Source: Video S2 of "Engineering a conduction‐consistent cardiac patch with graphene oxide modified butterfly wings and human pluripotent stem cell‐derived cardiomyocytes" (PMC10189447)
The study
The authors grow cardiomyocytes derived from human induced pluripotent stem cells (hiPSC-CMs) on Morpho menelaus butterfly wings, whose scales carry parallel nanoridges. The wings are coated either with the hydrogel GelMA alone or with GelMA containing graphene oxide, a conductive material, and cell behaviour on the two is compared.

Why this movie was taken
It shows hiPSC-CM clusters on a wing coated with GelMA alone, the comparison condition without graphene oxide. Cells were loaded with the calcium dye rhod2 (red, brighter when intracellular calcium rises) and imaged on a confocal microscope with 561 nm light. The methods state that substrates were connected to a pacemaker (10 ms, 5 V/cm, 1 Hz). Single panel, 70 frames, played at 6× speed; the frame interval is not given and no clock is printed. Scale bar 250 µm. The paper does not identify individual structures in the field, including the straight bright bar at left.

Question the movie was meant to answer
How does the calcium signal in separate cell clusters change over time, and how do the clusters compare with one another in timing?

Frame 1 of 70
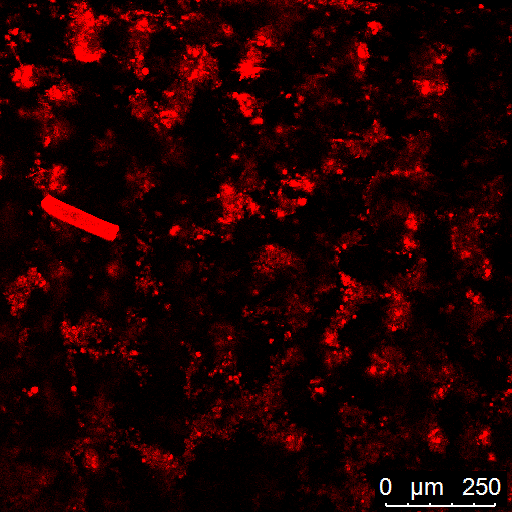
These are human iPSC-derived cardiomyocytes sitting in small groups on a GelMA-coated butterfly wing. In such cells, an action potential opens L-type calcium channels, and the entering calcium triggers ryanodine receptors to release much more from the sarcoplasmic reticulum. Cytosolic calcium rises, myofilaments contract, and SERCA and the sodium-calcium exchanger then clear it, so rhod2 should flash once per beat. Immature hiPSC-CMs often also fire spontaneously. Gap junctions carry excitation between touching cells, so cells within a cluster should flash together, whereas clusters without a cellular bridge can share timing only through an outside drive such as the pacemaker, or through mechanical coupling. The movie tests how far that timing is shared without graphene oxide.

At this moment the cells form many patches, mostly some 50–100 µm across, separated by dark gaps with little visible cellular connection, although thin or out-of-focus bridges could be missed. Rhod2 is uneven: some patches are intense, others faint. One frame cannot separate beat phase from dye loading, cell thickness or focus. The small, very bright spots are probably rounded or damaged cells, or dye trapped in organelles. The saturated, straight-edged bar is unlikely to be a cardiomyocyte; it may be a wing fragment or fibre.

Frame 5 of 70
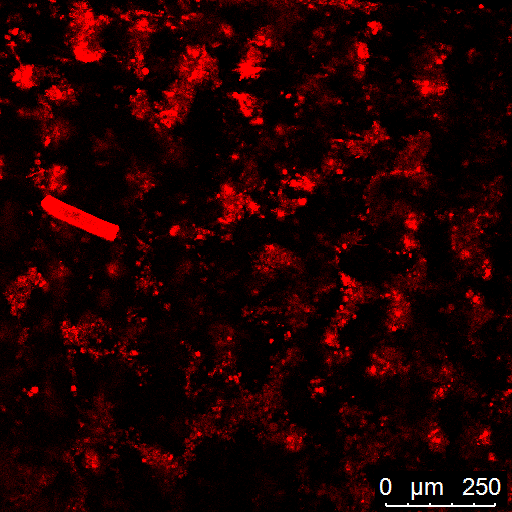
One group of cardiomyocytes in the upper field has probably just begun a calcium transient. Its rhod2 signal changes little at first, then rises in the latest frame along most of its roughly 200 µm length, filling the dimmer middle between two bright ends. Little outward movement accompanies this, so calcium release is likelier than cells shifting into focus. A near-simultaneous rise suggests the group is electrically continuous, probably through gap junctions, but the sampling is too coarse to show where excitation began.

A fainter patch about 500 µm away, toward the opposite side, brightens in the same frame, as do groups lying between it and the centre. They could share a pacing pulse with the upper group or coincide by chance; one rise cannot tell these apart. Other groups are already at another phase. The branched cluster right of centre, a small group near the upper-left edge and a small cluster below the branched one were bright one frame ago and are now clearing calcium, and the compact central cluster flashed a frame before that. Many groups are therefore active, but they do not fire together.

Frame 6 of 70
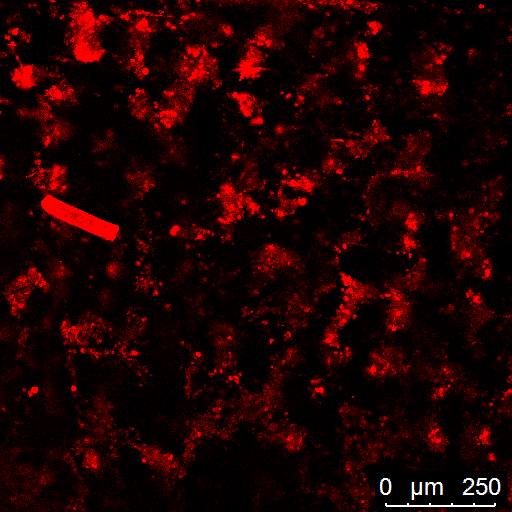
The elongated upper group is now clearing the calcium it released, so the rise in the last note was a real transient. Its rhod2 signal drops within one frame, most clearly in the middle, while the two bright ends persist. SERCA pumping calcium back into the sarcoplasmic reticulum, helped by the sodium-calcium exchanger, probably drives this fall. The cells barely shift, which argues against a focus change. The fainter patch about 500 µm away dims in the same frame, so the two have now shared both a rise and a fall. That fits a common pacing pulse, but two independent beaters could still match over one beat.

Two other clusters do the opposite. One near the upper-left edge, roughly 250 µm from the elongated group, brightens, mainly in its dimmer upper part. The branched cluster right of centre also refills, after dimming only one frame ago. Both are probably releasing calcium while the elongated group clears it, as expected without effective electrical coupling or uniform capture by the pacemaker.

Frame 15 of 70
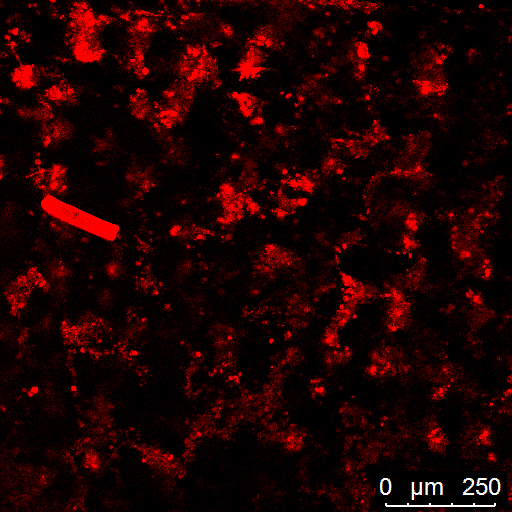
The elongated upper group of cardiomyocytes beats rapidly, releasing calcium about every second frame. Its rhod2 signal fills the dimmer middle at frames 8, 10, 12 and more weakly 14, falling almost to baseline between them, and is low again now. The sarcoplasmic reticulum therefore reloads within about two frames. The changing height of the flashes need not mean changing calcium release, because one frame is close to half a beat and may catch a transient at its peak or far down its decay. The small patch beside the group flashes with it at 10 and 12 but alone at 7, so any electrical link between them is imperfect or delayed.

Other groups keep different rhythms. The cluster near the upper-left edge flashes every third frame, at 9, 12 and again now. The branched cluster and the compact central cluster are also bright now, while the elongated group is quiet. The fan-shaped patch fires as well, most strongly at 7. Many clusters are thus active, at rates that differ by half or more, which one pacing pulse capturing every cluster would not produce.

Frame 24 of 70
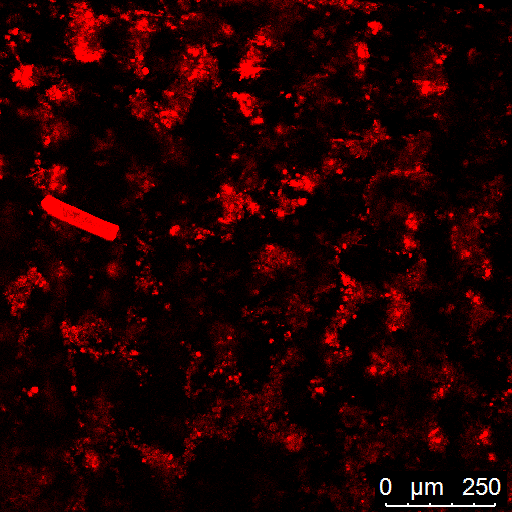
Calcium activity stays local, with each group keeping its own rhythm over these nine frames. The branched cluster bordering a dark gap right of centre is dim now but released calcium at frames 19 and 23. The fan-shaped patch to its left fires too, clearly at 16, 20 and 22, so it contains excitable cells. The group near the upper-left edge flashes at 17, 20 and 23.

The ring-like cluster near the centre consists of two parts that fire separately. Its lower half fills with rhod2 signal at 18, 21 and now, every third frame, whereas its upper half fires at 17, 22 and now. The filling of the lower half makes the open middle look narrower. Bright spots on its sides also draw inward by up to about 1 µm in step with that calcium, so a small contraction probably accompanies each release, though brightening next to a spot could mimic part of this shift.

The elongated group is nearly flat until 20, then shows weaker flashes at 21 and 23. It may have paused, or each frame may have fallen between its peaks, since its beat lasts close to two frames. Local rhythms such as these fit weak coupling between clusters.

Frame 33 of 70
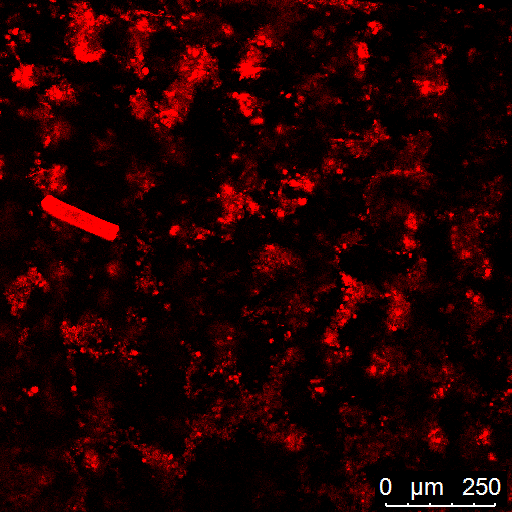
The branched cardiomyocyte cluster right of centre has raised its calcium again. Rhod2 fills the dimmer tissue between its bright spots, as it also did at frames 26 and 30, and falls nearly to baseline in between. Such recovery rules out bleaching or dye loss as the main cause and probably reflects repeated release from the sarcoplasmic reticulum. Its apex shifts by up to about 2 µm along with the calcium, so these cells probably contract as well.

The elongated upper group flashes on alternate frames, 25 to 33, growing taller towards the present. The small patch beside it flashes in the same five frames and dims in the same gaps. A shared run like this makes electrical coupling between the two likely, probably through gap junctions. The growth in height may only mean that each frame catches the beat nearer its peak.

The triangular patches near the far side are dim now after flashing three or four frames ago, so the rise is not field-wide. The lower half of the ring-like cluster still fires every third frame, but more weakly, so its middle looks more open. Several groups are therefore rhythmic, each at its own rate.

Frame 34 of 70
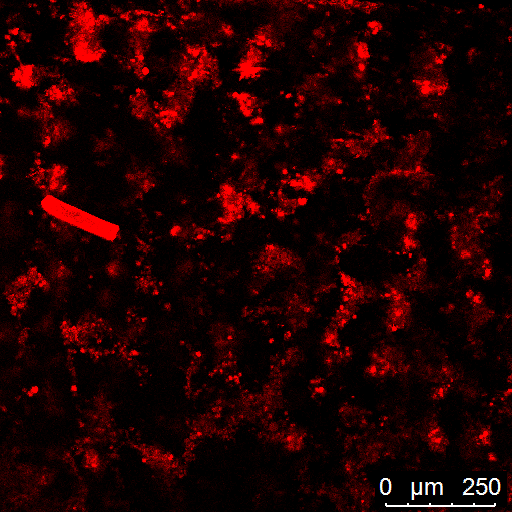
The elongated upper group is clearing calcium again: rhod2 falls through its middle within one frame while the bright ends persist, as in the first beat. The small patch beside it dims at the same time. Sharing the fall as well as the high level strengthens the case that the two are electrically joined, probably through gap junctions, though a common pacing pulse would look similar.

The compact cluster left of the ring, roughly 300 µm away, does the opposite. Its dimmer tissue fills in without clear displacement, probably an early phase of its own release. The upper half of the ring and the cluster near the upper-left edge fill in the same frame. The branched cluster instead loses most of its transient. Because that cluster is farther down the field yet falls with the upper group, line-scan delay alone does not readily explain the central cluster's opposite phase. Independent firing or delayed activation could. The fan-shaped patch, between its own flashes, changes little.

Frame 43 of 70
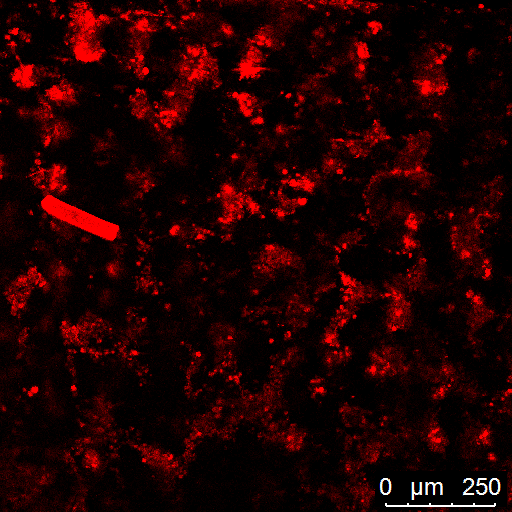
Calcium release continues patch by patch, and separate groups are at different phases. A small group near the upper-left edge flashes strongly at frame 36, more weakly at 39, and strongly again now, filling its body without obvious displacement. The compact central cluster, almost 500 µm away, is at its low level now after flashes at 37, 39 and, more weakly, 41 and 42. One group is therefore probably releasing calcium while the other clears it.

The elongated group flashes at 35 and 37, stays low for several frames, rises again at 42 and is back near baseline now. The low stretch may be a pause or beats sampled between peaks. The lower triangular patch near the far side, which also flashed at 36, has refilled, and a small cluster below the branched one is rising again after firing at 36 and 39. The fan-shaped patch fires at 36, 38 and 42 and is clearing now.

The groups recover repeatedly, which points to release and reuptake rather than dye loss. Independent pacemaking, with few electrical bridges between groups, would explain the differing rhythms best; incomplete pacing capture remains possible.

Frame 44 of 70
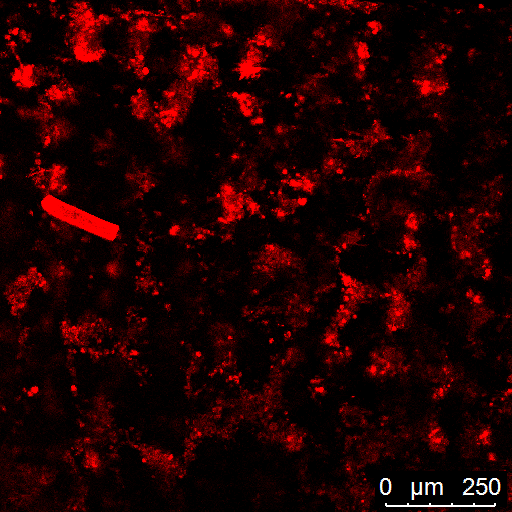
The elongated upper cardiomyocyte group is releasing calcium again, and the compact central cluster, about 300 µm away, rises with it. Rhod2 fills the dimmer middle of the elongated group, the small patch beside it and the body of the central cluster within one frame, with little displacement. The branched cluster right of centre fills in the same frame. The small patch has repeatedly shared both rise and fall with the elongated group, which strengthens the case for gap-junction coupling between those two.

The central cluster is different: ten frames ago it filled while the elongated group was clearing calcium. Their relative phase therefore shifts, which fits two independent rhythms drifting past each other better than a fixed conduction delay, although coarse sampling of a short delay could look similar.

Meanwhile the small upper-left group loses the signal it had just gained, as does its neighbour nearer the upper edge, and the lower triangular patch near the far side dims, probably as SERCA refills their stores. Release in some clusters thus coincides with clearance in others, and the fan-shaped patch changes little.

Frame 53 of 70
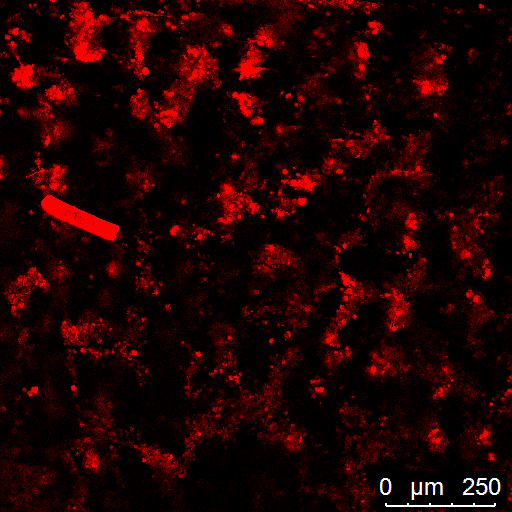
Separate cardiomyocyte groups keep cycling calcium with no common flash. The elongated upper group flashes strongly at frames 46 and 48, stays low for four frames, and shows only an intermediate rhod2 level now, probably part of a transient rather than its peak. The compact central cluster, which rose with it nine frames ago, is at its low level now. The pair is out of step again, favouring separate rhythms over a fixed conduction delay, although sparse sampling could mimic slippage.

A narrow group left of the elongated one now fills the tissue between its bright spots, as it did at 46. Its seven-frame gap makes it much slower than its neighbour, which beats about every two frames. The fan-shaped patch fires at 45, 48 and 51.

The ring-like cluster still behaves as two units: its upper half is bright now, whereas its lower half flashed at 49 and 52. The branched cluster, bright at 48 and 51, is clearing calcium. Pacing may capture some groups, but it does not align them all.

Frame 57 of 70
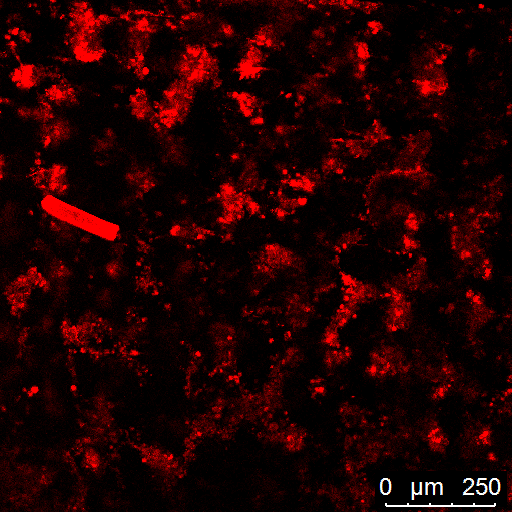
The elongated upper cardiomyocyte group releases calcium again. After a smaller flash at frame 55 its rhod2 signal falls to baseline, then fills the middle within one frame while the outline holds still. The small patch beside it fills at the same time, another shared rise that fits gap-junction coupling between the two.

The narrow group to its left, under 150 µm away, has stayed dim between its bright spots since its last release. Close neighbours can therefore be out of phase, which points to a missing or weak electrical bridge.

The branched cluster, the small cluster below it, the fan-shaped patch, and the lower triangular and far upper patches near the far side are also fuller now, and the compact central cluster rises partway. That overlap could come from pacing of some groups or from chance alignment of independent rhythms. The release is still not field-wide. The upper half of the ring, the patch above the arched strip and the tissue between them, a stretch of about 240 µm, were all bright one frame ago and clear calcium together now. Their shared timing suggests that they form one connected unit.

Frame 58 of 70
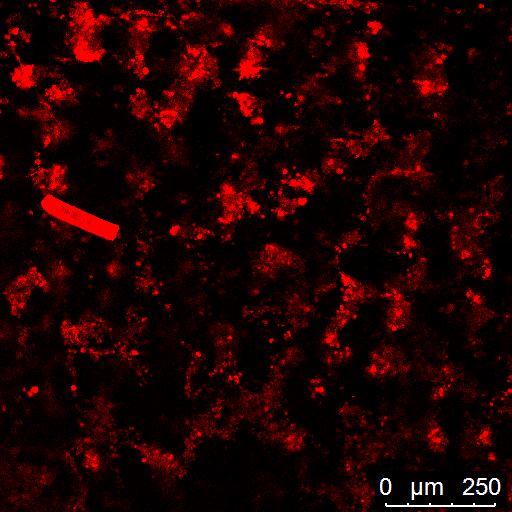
The elongated upper cardiomyocyte group is already clearing the calcium it has just released. Rhod2 falls through its middle within one frame while the bright ends and the outline hold, which again fits SERCA and the sodium-calcium exchanger removing cytosolic calcium. The small patch beside it dims too, so the pair again shares a fall, as gap-junction coupling would predict.

Most groups that were bright a frame ago fade with it: the branched cluster and the small one below it, the lower triangular and far upper patches near the far side, the fan-shaped patch, the compact central cluster and a small group below and left of it. These separated groups overlap in clearance, as a common pacing pulse could produce. However, the triangular patch dimmed earlier while the elongated group was rising, so this alignment is not fixed; intermittent capture or independent rhythms briefly coinciding fit better.

The lower half of the ring brightens instead, so even this decline is not field-wide.

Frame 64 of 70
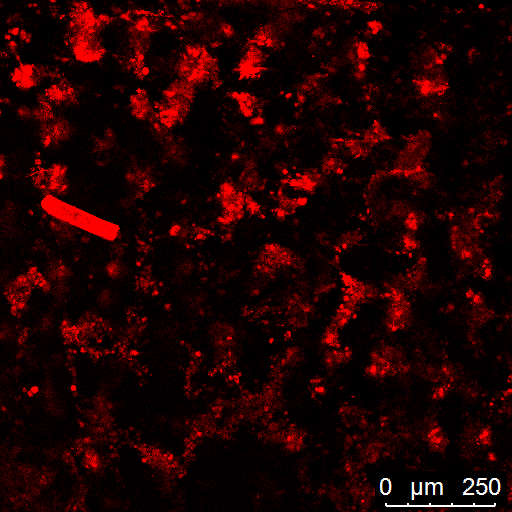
The elongated upper cardiomyocyte group is releasing calcium again. It stays low for three frames, flashes partly at frame 62, clears, and fills its middle again now while the outline holds, so it is still cycling about every two frames. The small patch beside it flashes at both 62 and 64, another shared run that fits gap-junction coupling between the two.

About half of the active groups are bright at once now, the broadest overlap so far. The branched cluster and the small one below it, the compact central cluster, both halves of the ring, the fan-shaped patch and the patch above the arched strip all fill in this frame. A common pacing pulse could do this. However, the strip patch was clearing calcium during the elongated group's strong release seven frames ago, so their relation is not fixed, and rhythms of different period must sometimes coincide.

The small upper-left group and the lower triangular patch near the far side instead lose the signal they had a frame ago. Even this broad release is therefore not field-wide.

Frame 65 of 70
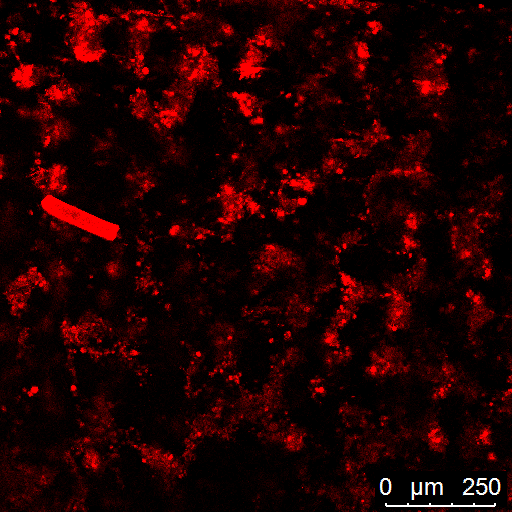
The elongated upper cardiomyocyte group is clearing calcium one frame after its release. Rhod2 thins through its middle while the bright ends hold, probably as SERCA and the sodium-calcium exchanger remove calcium. The other groups that overlapped with it a frame ago fall too: the patch just above the arched strip about 500 µm away, the compact central cluster, the ring, the branched cluster and the small one below it all return close to their low levels. A shared rise and fall over one beat fits a common pacing pulse or rhythms that briefly coincide.

The lower triangular patch near the far side does the opposite. It brightens strongly without clear displacement, having been dim a frame ago, so it is probably releasing calcium while the others clear it. The far upper patch, about 170 µm from the fading strip patch, gains a little signal between its bright spots, less than in its stronger flashes. Proximity therefore does not ensure shared timing.

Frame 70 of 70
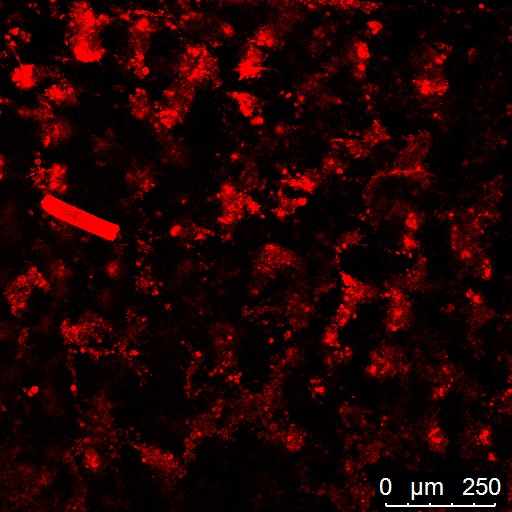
Cardiomyocyte groups fire in turn to the end. The elongated upper group beats strongly at frame 66 and is low now. The far-side groups each cycle at their own times: the lower triangular patch flashes at 68, the far upper patch at 69, and the patch above the arched strip at 67 and, partly, now. The small upper-left group flashed one frame ago. The branched cluster and the lower half of the ring, both active at 67, are bright again. The elongated group and the strip patch, which rose together six frames ago, are now apart, which weakens the case for one pacing pulse capturing both.

Over the whole movie, many clusters cycle calcium and recover, at rates from about one beat per two frames to one per four or more. Two regular clusters below the branched one, only about 120 µm apart, keep periods near 3.5 and 4.3 frames. Sampling one common rhythm could not yield different periods, so these groups run on separate rhythms. Sparse electrical bridges and incomplete pacing capture probably explain this; the unknown frame interval leaves rates in seconds unresolved.

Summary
These hiPSC-derived cardiomyocytes work as many small groups rather than one sheet. In such cells, excitation admits calcium, the sarcoplasmic reticulum releases more, and SERCA and the sodium-calcium exchanger clear it. Rhod2 shows the rise and fall here; the molecules are inferred.

Most transients rise within one frame and fade in one or two. The elongated upper group flashes about every second frame, for example at 8, 10 and 12, at each odd frame from 25 to 37, and at 62, 64 and 66. Its small neighbour mostly follows it, probably through gap junctions. Other groups are slower: about 2.5 frames per beat in the compact central cluster, 3 near the upper-left edge and in the lower half of the ring, and 3.5 and 4.3 in two clusters below the branched one. The narrow group beside the elongated one fires only every 7–13 frames. The fan-shaped patch also fires. The field's mean signal stays level, and each group recovers, so bleaching cannot explain the dimming.

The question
Calcium rises and falls repeatedly in most clusters, and the clusters do not share one timing. They differ in period, not only in phase, so their alignment drifts: the central cluster fills at 34 while the elongated group clears, yet they rise together at 44. The broadest overlap, at 64, includes about half of the active groups. One common rhythm sampled coarsely would give a single apparent period, so most groups probably beat independently, through sparse electrical bridges and failed or incomplete pacing capture. Some neighbours do form units: the elongated group with its small patch, and a stretch of about 240 µm from the upper half of the ring to the patch above the arched strip. In the paper's graphene oxide movie, which covers a smaller field, nearly the whole field rises and falls together every four frames. That contrast fits better coupling or capture there, but one field of each cannot separate these causes. Without a frame interval or pacing marker, rates in seconds and 1 Hz capture cannot be determined.

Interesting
1. The far upper patch flashes near every fourth frame for much of the movie, the same spacing as the graphene oxide field. If the two movies share a frame interval, it may be a rare group captured by the pacemaker. Confidence is low. A pacing marker and a change of pacing rate would test this.

2. The two halves of the ring fire separately, although they lie within tens of micrometres. The sides draw inward by up to about 1 µm with the lower half's calcium, so that half probably contracts, yet this does not visibly trigger the upper half. Contraction is moderately likely; weak mechanical coupling is a guess. Blebbistatin, gel-displacement tracking and connexin-43 staining would test both.

3. Bright spots persist while surrounding tissue cycles, and a cluster at the left edge below the bar shows no transient at all. Rhod-2 can accumulate in mitochondria [PMC12271852], so the spots may be mitochondrial dye or damaged cells; the silent cluster may be quiescent or non-cardiac. Confidence is low. Mitochondrial, viability and troponin T labelling, with a caffeine challenge, would help.

